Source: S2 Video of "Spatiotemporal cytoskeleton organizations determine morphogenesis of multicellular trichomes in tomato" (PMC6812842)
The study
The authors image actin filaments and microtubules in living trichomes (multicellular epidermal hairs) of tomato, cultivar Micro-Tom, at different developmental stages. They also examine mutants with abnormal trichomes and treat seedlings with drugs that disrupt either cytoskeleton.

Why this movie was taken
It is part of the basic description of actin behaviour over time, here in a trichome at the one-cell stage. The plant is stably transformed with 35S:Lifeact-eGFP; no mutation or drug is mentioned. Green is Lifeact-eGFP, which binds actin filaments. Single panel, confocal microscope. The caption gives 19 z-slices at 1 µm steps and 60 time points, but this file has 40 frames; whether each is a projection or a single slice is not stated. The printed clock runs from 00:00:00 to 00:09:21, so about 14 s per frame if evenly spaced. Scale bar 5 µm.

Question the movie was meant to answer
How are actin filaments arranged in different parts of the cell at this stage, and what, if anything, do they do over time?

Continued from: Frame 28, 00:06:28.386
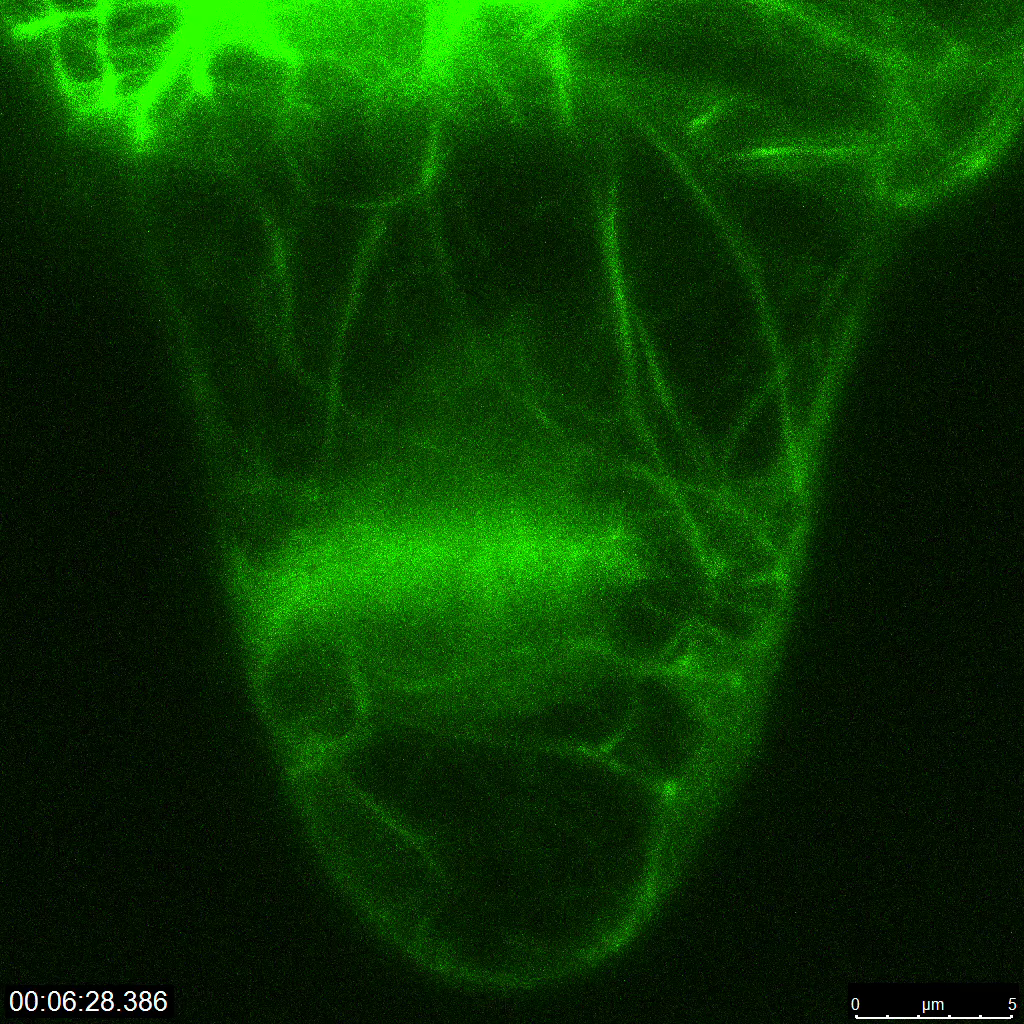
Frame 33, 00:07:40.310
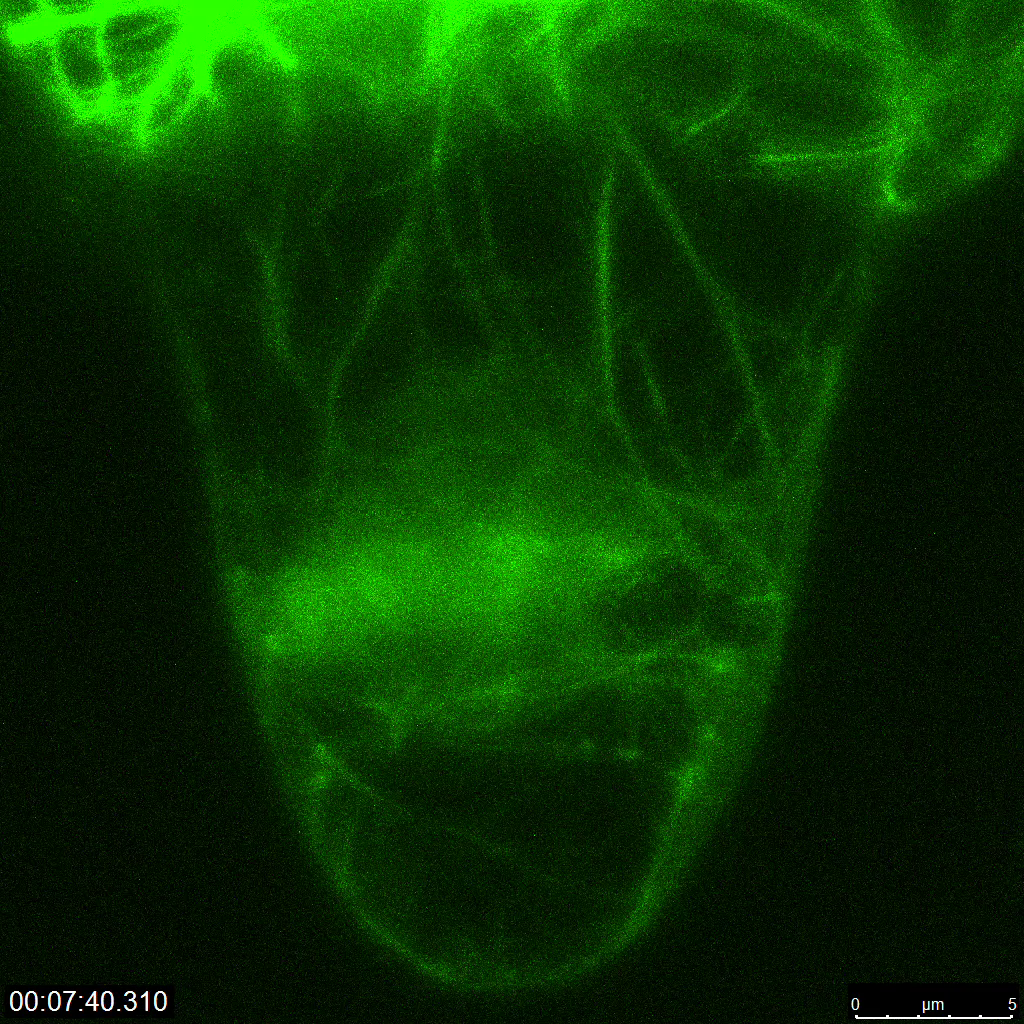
The mid-cell band has stopped growing and is fading. It loses about a fifth of its brightness while the cytoplasm basal to it stays nearly steady, so bleaching alone does not explain the loss. Its lagging edge condenses into a bright focus by 6:57, tapers by 7:11, then fades without entering the gap. On the docked flank the band thickens toward the tip, and a cortical focus persists at its corner. A phragmoplast that has paused or begun to dismantle after docking would fit the earlier growth and this decline, but no plate is seen and the gap shows that any crossing is incomplete in this plane. Loosely bundled perinuclear actin or defocus remains possible.

In the gap, the branched mesh thins and an oblique cable runs beneath the band to the flank, so those filaments probably bundled or turned over.

Basally, the long curved cable straightens and the opposite flank's strand joins the central one in a smoother line, suggesting restored tension. One prong of the fork becomes an isolated fragment, probably by severing.

Apically, the flank ring opens and the transverse cable thins to scattered puncta, so its new anchor did not stabilise it. A fine strand now extends across the apical space.

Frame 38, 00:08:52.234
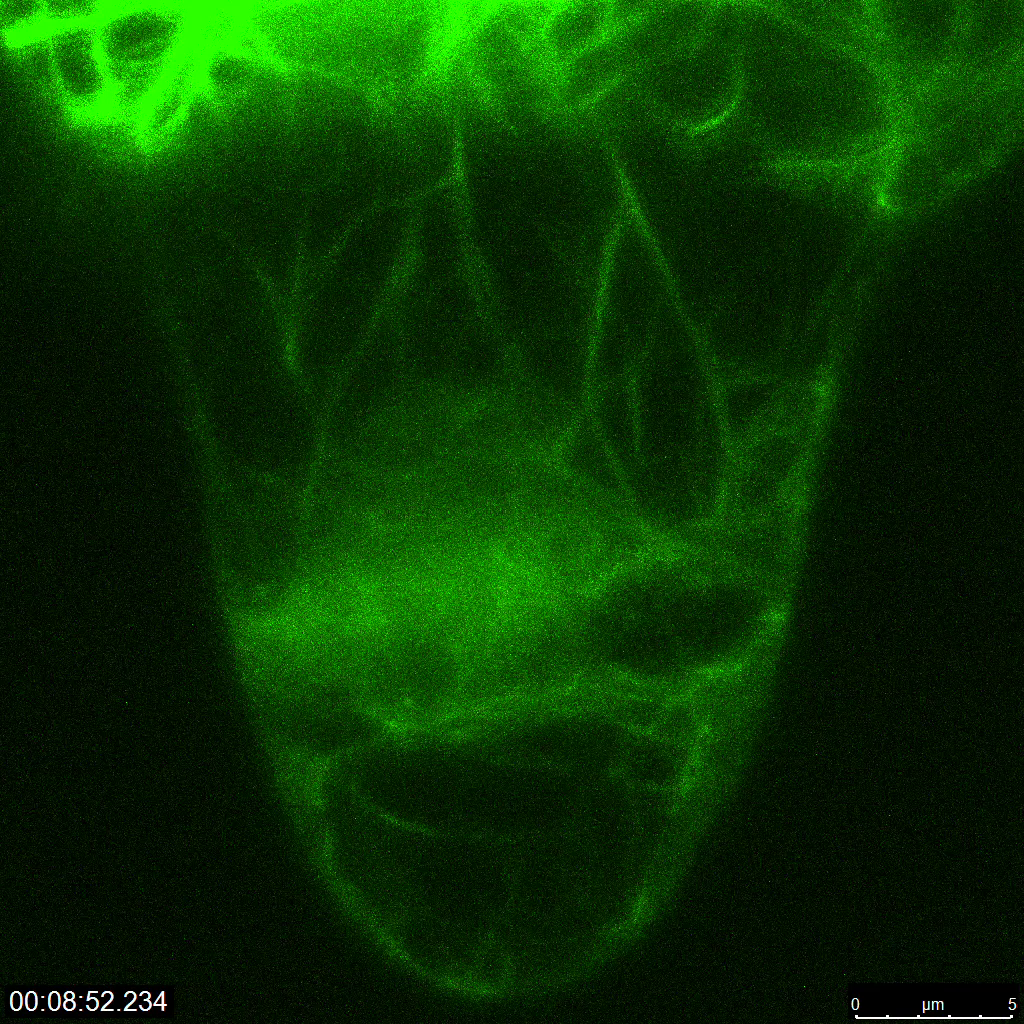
The cell is clearing filaments from the gap beside the mid-cell band and gathering actin around its edges. The branched mesh and short cortical spikes there disappear, leaving a smooth oval void about 5 by 3 µm bordered by bundles, which supports a vacuole lobe with actin in the surrounding cytoplasm. The band dims further, stays filled and never re-enters the gap. This decline does not decide its identity: a phragmoplast losing its actin and a perinuclear mass spreading out could look alike, but only the former readily explains why the band grew outward as a flat bar before fading.

On the tip side of the lobe, the bundle tightens into a straight cable by 7:54, then thickens, bends and frays by 8:52, probably as crosslinking increases and tension falls. The punctate transverse cable below it is lost, leaving a small loop at one flank.

Basally, two long cables meet in a Y, probably by zippering, and one gains a side branch toward the band. The central cable's lateral strand separates, keeping only a thin arched link. The isolated fragment persists, so severing does not necessarily bring rapid disassembly.

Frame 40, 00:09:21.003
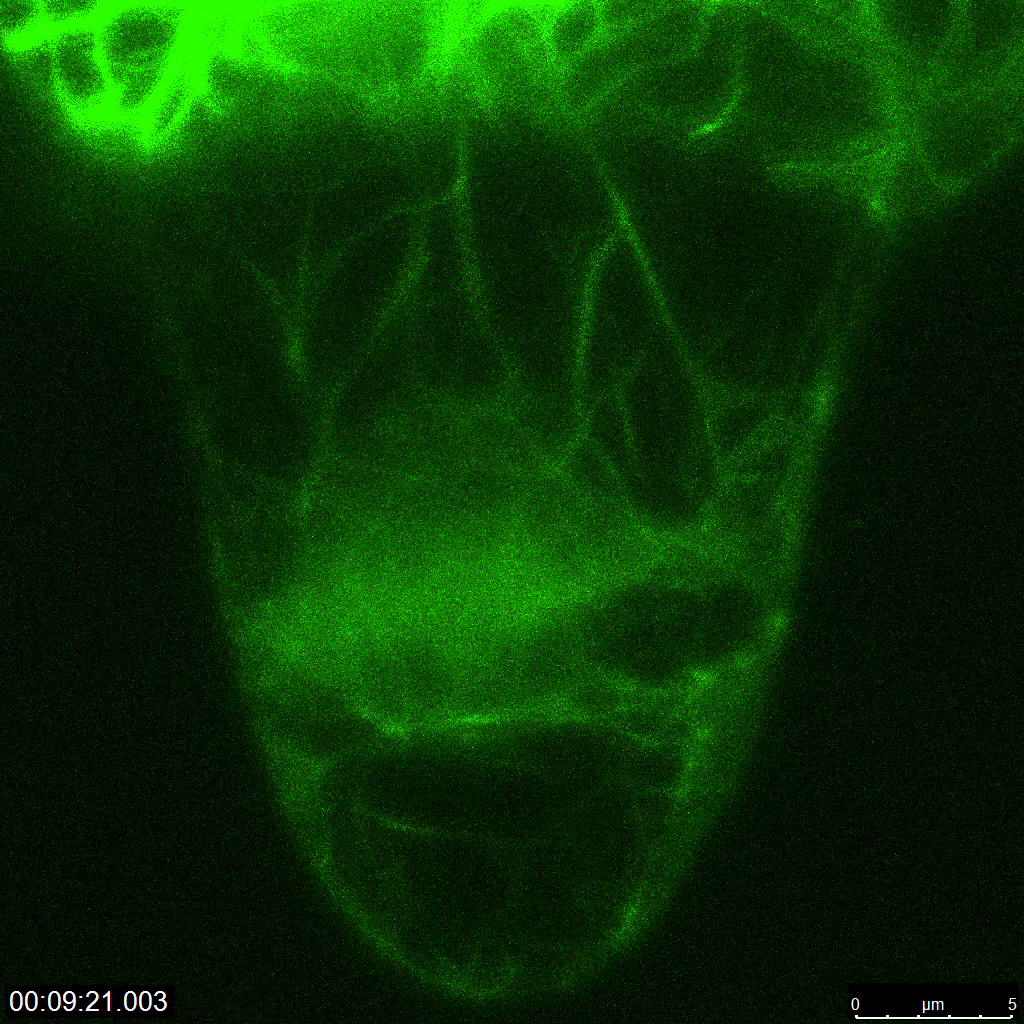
The cell is zippering cables together toward the base and re-tensing the bundle nearer the tip. The basal Y's fork moves about 1 µm tipward (roughly 0.04 µm/s) as its shared stem lengthens and one arm bends to follow, which supports crosslinker-driven zippering. The isolated fragment still persists.

On the tip side of the vacuole lobe, the frayed bundle consolidates into a thin, bright, straighter cable, its middle shifting about 0.5 µm tipward. Myosin pulling or a bulging lobe could explain this. The small flank loop fades, while the fine apical strand remains.

The mid-cell band blurs into a broad, filled glow with no plate or cleared centre. Over the whole movie it has moved about 3.5 µm tipward, against roughly 1 µm of drift in the cell's walls, so the mid-cell cytoplasm itself is displaced by about 2 µm. Its earlier growth fits a phragmoplast best, but this remains unproven.

Overall, the cell keeps a regional plan, with longitudinal cables basally and transverse or curved bundles around vacuole lobes apically, while individual cables bundle, slide and disappear within minutes. The cell outline barely changes, so this remodelling does not require measurable growth.

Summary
In this young trichome, actin forms long basal cables, bundles around probable vacuole lobes and finer apical filaments. In other plant cells such arrays carry organelles and support cytoplasmic strands. The plan is regional, but individual cables change within minutes. By 2:24 the tip foci have joined a transverse cable, which moves about 2 µm toward mid-cell by 3:07, settles back slightly, then moves again after 5:16. Its bundles curl into a ring, reopen, and by 7:40 are mostly lost, leaving a dark apical space with a cortical rim. A flat mid-cell band, present from the start, brightens until about 2:50, tilts by 4:05 and lengthens from about 5 to 11.5 µm by 5:16 at nearly constant thickness. It reaches one flank by about 6:00, stalls about 5 µm from the other, then fades. An expanding phragmoplast is the best reading, but no plate or nuclei are resolved and perinuclear actin is not excluded. The band also moves about 2 µm tipward relative to the walls. Basally, cables straighten, fork and, by 9:21, share a lengthening Y-shaped stem. The tip ends about 0.7 µm farther out, but the base shifts at least as much, so this is drift rather than growth.

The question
The movie answers partly. It clearly shows arrangement: mostly longitudinal or oblique cables basally, a dense or diffuse transverse zone at mid-cell, and curved or transverse bundles with cortical foci near the tip (0:00, 2:24, 4:05). It also shows that the filaments are not static: they bundle, separate, bend, move and disappear (compare 0:00, 4:05, 7:40 and 9:21). The apical pattern is less durable than I implied, since its basket is largely gone by the end. The movie does not separate turnover, myosin transport and movement in depth. In the first minute the cell interior brightens while apical cables dim, as a deeper section would give. Bleaching contributes later, but the band loses about 40% from its peak, roughly twice the loss in the cytoplasm beside it. One cell cannot establish what is typical of the stage, and if this cell is dividing, its mid-cell zone may not represent a resting one-cell trichome.

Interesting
1. The mid-cell band grows at about 1.3 µm per minute, contacts one flank, then fades. Cell plates in tobacco BY-2 cells widen at about 1-3 µm per minute [PMC2490694], and in moss Lifeact marks both the phragmoplast midzone and filaments running from its edge to the cortex [PMC4171706], as here. A one-sided phragmoplast is therefore likelier than perinuclear cytoplasm. Confidence is moderate: neither cell plate nor nuclei are resolved. Imaging Lifeact with microtubule, chromatin and cell-plate markers for an hour would decide.

2. The apical basket gives way to a dark space roughly 10 µm wide. A vacuole lobe may be expanding and displacing actin to the cortex. Confidence is moderate that the filaments clear from view, low on the cause, because a shift from a cortical to a median plane would look similar. A tonoplast marker with complete z-stacks would test this; a myosin inhibitor would test whether motors are needed.

3. Basal cables join while a nearby isolated fragment persists from 7:40 to 9:21. Crosslinking may drive zippering and protect severed bundles; with purified proteins, bundling by fascin, an animal crosslinker, slows disassembly by cofilin [PMC10949937]. Confidence is moderate for joining, low for protection. Faster volumetric imaging in villin or fimbrin mutants, and fragment lifetimes after latrunculin, would test it.

